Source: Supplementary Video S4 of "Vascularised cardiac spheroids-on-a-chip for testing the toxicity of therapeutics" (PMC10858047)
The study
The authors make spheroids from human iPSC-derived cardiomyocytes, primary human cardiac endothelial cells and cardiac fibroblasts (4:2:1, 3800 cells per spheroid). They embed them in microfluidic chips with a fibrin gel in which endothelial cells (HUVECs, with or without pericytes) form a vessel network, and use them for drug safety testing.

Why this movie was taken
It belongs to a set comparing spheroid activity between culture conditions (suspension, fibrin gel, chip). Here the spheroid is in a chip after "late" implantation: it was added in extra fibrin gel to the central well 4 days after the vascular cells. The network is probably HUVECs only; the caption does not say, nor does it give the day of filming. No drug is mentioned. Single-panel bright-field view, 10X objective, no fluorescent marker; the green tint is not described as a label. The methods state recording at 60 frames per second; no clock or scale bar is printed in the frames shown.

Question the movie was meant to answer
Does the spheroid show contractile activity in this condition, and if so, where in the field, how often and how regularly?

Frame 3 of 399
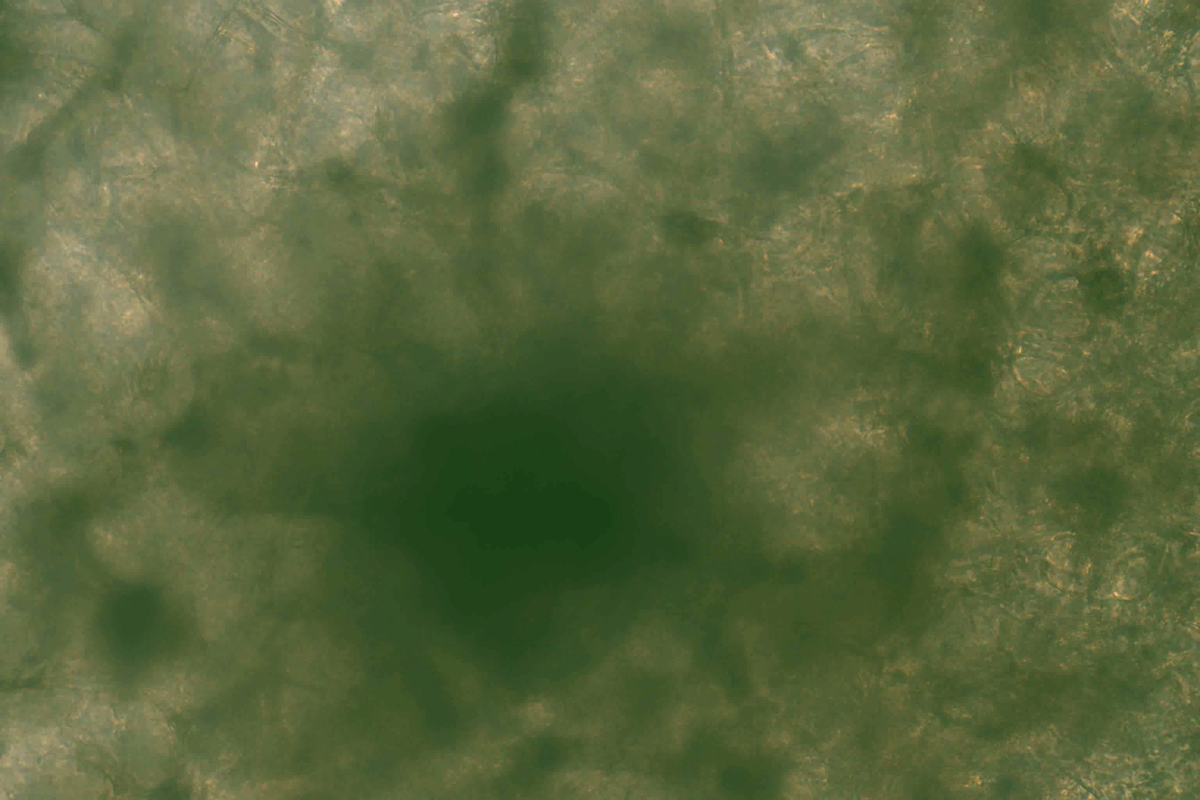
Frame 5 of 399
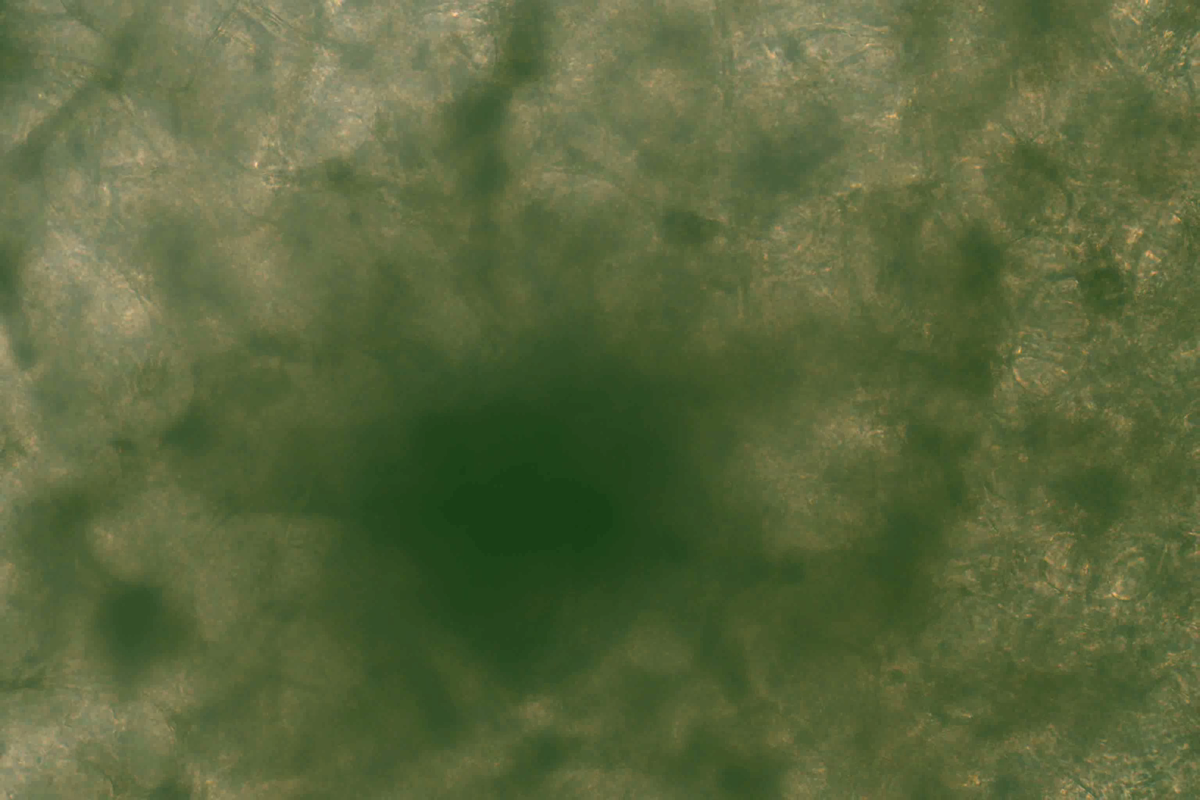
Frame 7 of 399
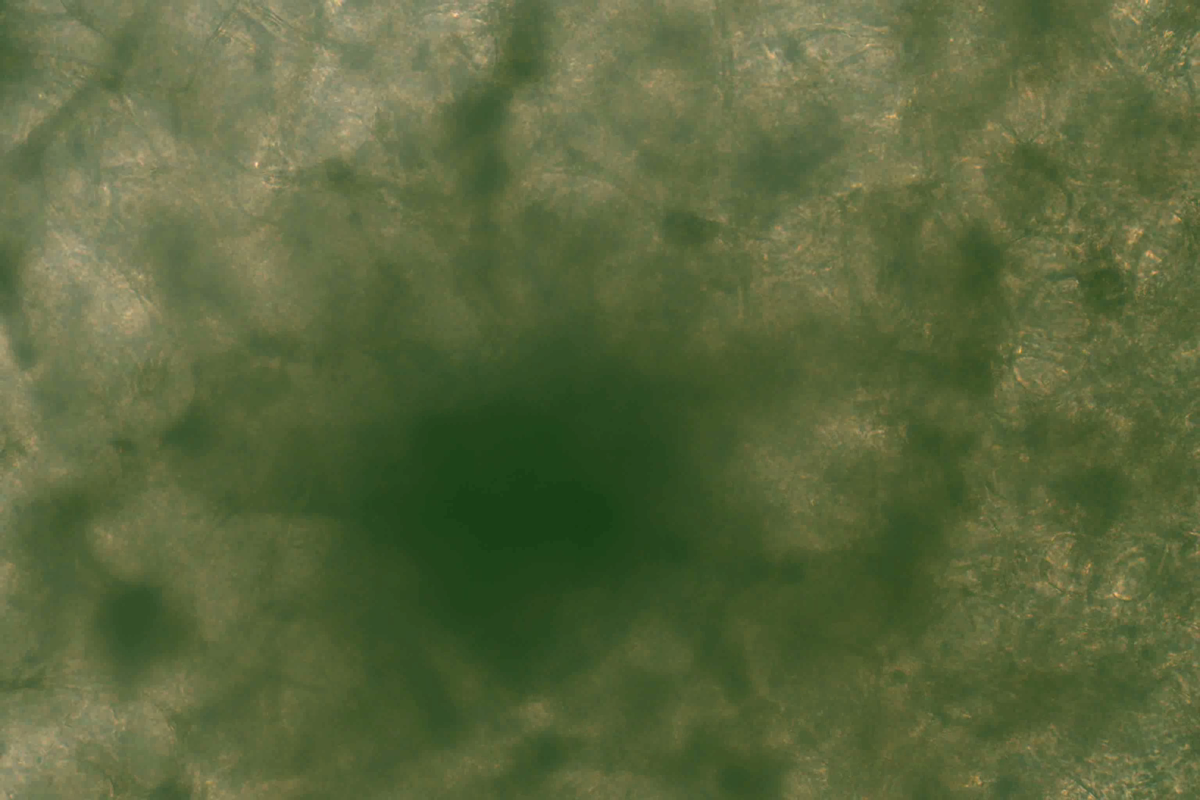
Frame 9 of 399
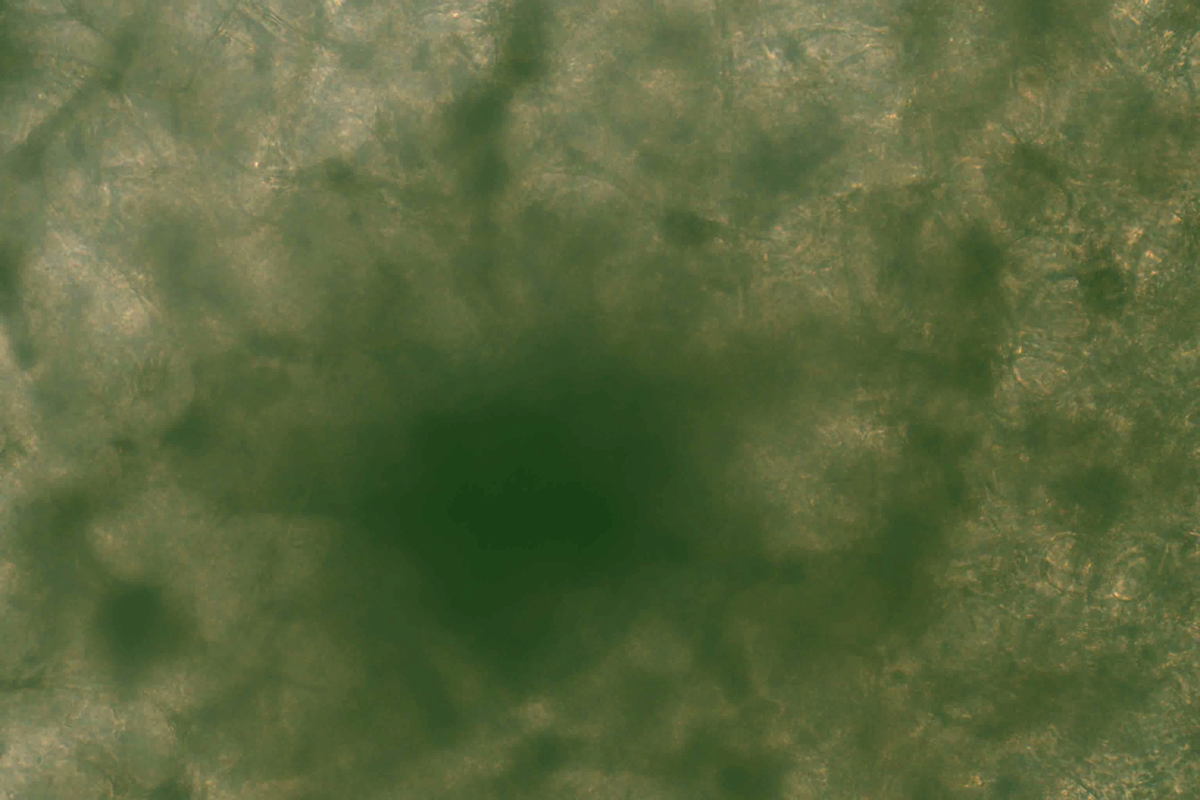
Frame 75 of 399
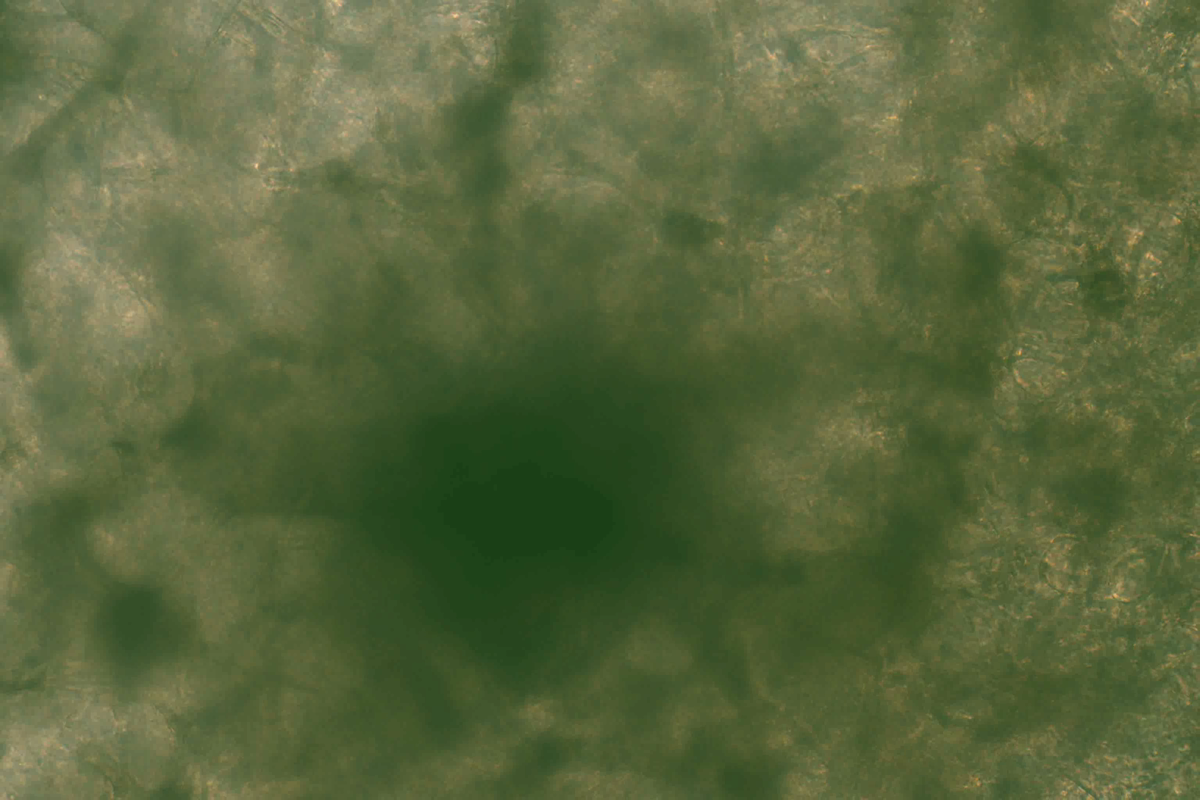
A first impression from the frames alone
The beat looks like directional shortening plus a shift or tilt, not radial squeezing. By the notes' tracking, the fibre-rich flank moves about 1.2 pixels toward the core and the gel below about half as far toward it. The strand on the far side from that gel moves about a third of a pixel away from the core, and the opposite flank hardly moves. The gel below and the strand therefore shift in the same direction, so a shared translation or rocking is superimposed on the shortening. Along the other axis, one side is still and the other is pulled in. The simplest inference is that the cardiomyocytes shorten mainly along one axis against a firm anchor on the quiet side, or that the spheroid tilts about that anchor. Aligned cardiomyocytes, a stiffer boundary between the late-added and the older fibrin, or attachment to the chip could each cause this. It matters for drug assays, because a single-region readout would depend on which side is sampled. The contact sheets cannot confirm sub-pixel motion by eye.

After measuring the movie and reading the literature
Beating heart spheroid drags gel from one side
In one late-implanted chip, all 48 beats of the heart-cell spheroid haul the gel on its lower right inwards by about one pixel, nudge the gel above slightly away and leave the left almost still, whereas a spheroid in an early-implanted chip of the same study pulls gel in from every side.

Does this late-implanted spheroid squeeze its gel evenly? Not in the plane filmed. The cause, however, could not be tested: there is one late-implanted movie, one focal plane, and no measure of gel stiffness or sarcomere direction.

I tracked 50-pixel blocks with a gain- and offset-corrected gradient method and averaged 48 beats. The lower right moves about 1.2 px left per beat, the gel below 0.5 px up toward the core, the top strand 0.27 px up and away from it, and the left under 0.1 px. This pattern is present in 48 of 48 beats. The first reader's numbers are right.

The file is heavily compressed, so I checked the still side. Keyframes alone give the same pattern, and a synthetic half-pixel shift is recovered on the left. The upper right is in focus, equally textured and nearly still, so focus alone does not decide what moves.

The field is a shift plus strain along one oblique axis, with almost none across it. A sink at the core explains 13%, and none of 25 alternative centres makes the field point inward everywhere. So 'directional shortening plus a shift' holds as a description, but the axis runs toward the lower right and the fit reaches only 55%. On the lower right the pull stays near 1 px to the frame edge; a compact source in uniform anchored gel should fade (established mechanics). S12, an early-implanted chip, fades and is inward for 25 of 25 centres, which also proves that the tracker can see a radial beat.

Two of five other movies share the shift: the free spheroid S1 and the fibrin drop S3. The three early chips do not clearly share it: S12 is radial, S2 uneven but inward, S6 unclear. Because S1 and S3 are not chips, late implantation is not needed for a shifting beat.

My preferred account, at about even odds, is uneven holding: gel on the lower right is loose or has a free edge out of view. Against it, the zone just right of the core seems to shorten itself, which favours an off-centre or aligned contractile region, though those blocks are the least reliable. Depth also remains open, since the paper reports about 700 um between late-embedded spheroids and the network.

The paper counts beats by eye and plots rate only; none of its seven main figures shows motion direction. Direction- and depth-dependent motion in gel-embedded cardiac clusters is already published (PMC10643565). What remains is one clear example: a caution for single-region amplitude readouts, not a new mechanism.

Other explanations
1. Depth mixing (about 22%; probably also affects amplitudes). For: the paper reports about 700 um between a late-embedded spheroid and the vessel bed and trouble focusing on it; S4 is the only late-implanted movie, so depth and condition are confounded. Against: the in-focus upper right is nearly still with the same texture as the moving lower right (1.08 against 1.09); the left stays small at two fine scales, though coarser scales are too noisy to decide; a quiet plane could hide motion but not create the upward shift of the top strand. Not excluded without a z-series.
2. Aligned cardiomyocytes or an off-centre contracting region (about 23%). For: near-uniaxial strain; x-displacement grows from -0.47 at x=675 to -1.17 at x=825; the free spheroid S1 also shifts. Against: blocks near the core are the least reliable and coarser filtering raises near-core values to -1.3 to -1.5, so the gradient may be attenuation; alpha-actinin and cTnT in the study's imaged chip spheroids splay outwards in all directions, but those are different spheroids.
3. Rocking out of plane about the quiet side (about 5% as sole cause): in-plane rotation is small; out-of-plane tilt cannot be measured here.
4. Codec, stage shake: rejected.

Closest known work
Nearest: PMC10643565 (opened, passages): displacement vector fields of hiPSC cardiomyocyte clusters in hydrogel by multifocal brightfield imaging; states that contraction characteristics differ with depth and orientation. Same: label-free, gel-embedded, direction- and depth-dependent readout. Differs: 21 focal planes and three angles on the cluster itself; no one-sided haul of surrounding gel in the passages read. What is left as new is only this one example.
PMC10964252 (opened, passages): PIV software giving motion vectors of direction and intensity of cardiac organoid beating. Differs: a tool; surrounding gel not discussed in the passages read.
PMC7511828 (opened, passages): monolayer motion vectors; direction and order of motion affect measured contraction. Differs: 2D, paced.
PMC6004416 (opened, passages): principal contraction angle aligns with fibrin microthreads over 21 days. Differs: threads, not spheroids.
PMC7192581 (abstract only, in search): tumour spheroid traction analysis relying on spherical symmetry. Not beating.

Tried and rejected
- Motion arrows inside the dark core: discarded, low texture.
- Slow-drift map as an in-place positive control: the script failed; the synthetic shift was used instead.
- First S1, S2 and S6 fields were mostly drift; detrending was needed.
- Purely radial beat centred on the core, and a pure shift: both fit poorly (R2 0.13 and 0.26). Any other centre within 150 px: never all-inward.
- Coarse-scale tracking (sigma 10-30): too noisy to settle depth.
- One-sidedness as special to late implantation: weakened by S1 and S3.
- S6 as a clean radial control: it is not; its result depends on the centre chosen (ratio 0.04 to 13.9).

